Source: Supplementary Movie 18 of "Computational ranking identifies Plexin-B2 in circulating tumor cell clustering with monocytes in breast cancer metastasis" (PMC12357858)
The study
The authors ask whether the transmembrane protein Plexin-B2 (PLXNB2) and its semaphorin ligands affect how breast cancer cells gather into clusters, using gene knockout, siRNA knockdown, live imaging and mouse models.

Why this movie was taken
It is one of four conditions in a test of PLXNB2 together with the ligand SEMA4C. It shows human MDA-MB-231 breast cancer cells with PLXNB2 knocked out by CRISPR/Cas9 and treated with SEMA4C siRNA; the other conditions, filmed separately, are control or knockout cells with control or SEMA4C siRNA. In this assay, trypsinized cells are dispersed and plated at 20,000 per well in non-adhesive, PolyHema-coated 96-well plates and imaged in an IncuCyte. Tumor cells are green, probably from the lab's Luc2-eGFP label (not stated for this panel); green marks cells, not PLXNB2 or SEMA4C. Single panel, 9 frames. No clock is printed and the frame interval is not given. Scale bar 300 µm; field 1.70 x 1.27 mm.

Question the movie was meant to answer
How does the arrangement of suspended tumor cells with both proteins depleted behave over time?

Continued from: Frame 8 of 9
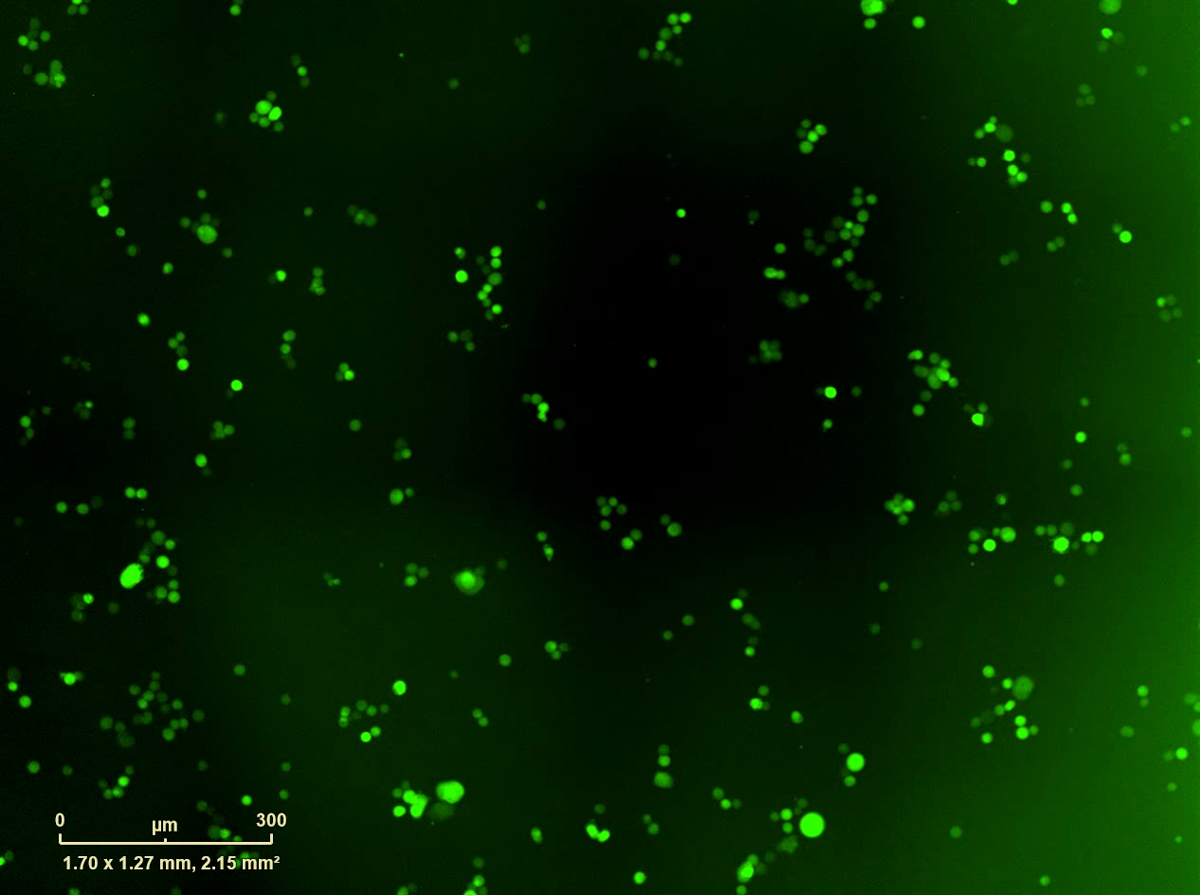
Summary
MDA-MB-231 cells on a non-adhesive surface have no substrate for integrins, so they can cluster only if chance meetings become lasting cell–cell contacts. With PLXNB2 knocked out and SEMA4C targeted by siRNA, little clustering followed. No clock or interval is given, so times are frame numbers; frame 9 repeats frame 8. In frame 1 most cells were rounded singles, short chains or open groups. Over frames 2–3 cells were mobile, neighbors drew together and small groups joined, including a column of about eight cells. From frame 4 net growth slowed: some contacts formed while others opened. In frames 5–8 most cells held their positions (about 75–90% within 7 µm between frames), with partner exchange and occasional movement of intact units, most of it around the plate or stage shift before frame 7. About half of the resolved cells still had no neighbor within 25 µm at the end, as at the start. One broad, scalloped knot persisted from frame 3 without lasting tightening. Settling, drift and rolling probably brought cells together, and residual adhesion held some.

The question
The doubly depleted cells gather early into small, mostly loose groups, then largely stall. Frames 1 and 3 show the gathering; frames 3, 5, 6 and 8 show persistent open groups and many unattached cells. The companion movies give this context. By their last frames, cells without a neighbor within 25 µm were about 13% with both proteins present, 23% with SEMA4C siRNA alone, 43% with PLXNB2 knockout alone and 48% here. Cells with PLXNB2 moved into large sheets or, with SEMA4C siRNA, medium clusters, whereas both knockout movies stayed scattered. This supports a requirement for PLXNB2, and SEMA4C siRNA adds little visible effect once the receptor is gone, as expected if the ligand acts largely through it. Each condition is one field, starting cell numbers differed (about 390 here, 530–900 elsewhere), knockdown is not visible, and a floor effect could hide a small added loss.

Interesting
1. Very large cells may anchor small clusters. The broad knot surrounds one (frames 3–8), another came to rest against a bottom knot (frames 6–8), and a third kept its small partner across about 175 µm (frames 5–6). They could be polyploid cells with more adhesive surface. Low confidence, as the lower-left one shed its neighbors by frame 7 and some may be doublets. Test with DNA and membrane dyes, scoring contact lifetime by cell size.

2. The knockout defect may lie in meeting and merging more than in compaction. Members stay round even in the large sheets of the control movie, and this line is known to make loose spheroids (PMC13116449), so round members do not mark the depletion. What differs is that both knockout populations become nearly stationary while PLXNB2-intact cells keep shifting and merging. Plexin-B2 is known to tune actomyosin tension and adhesion in stem cells (PMC8517024), but well-to-well medium flow or cell number could also explain this. Moderate confidence in the pattern, low in the cause. Test by tracking differently labeled control and knockout cells mixed in one well at matched density.

3. A cell may break into lobes and recover: left of center a bright cell became a string of small bodies in frame 4, and a round cell of similar brightness sat beside the same small neighbor in frame 5. This could be reversible blebbing, but drifting debris or exchange of cells is possible. Low confidence. Test with fast, high-resolution membrane imaging, a death dye and myosin inhibition.

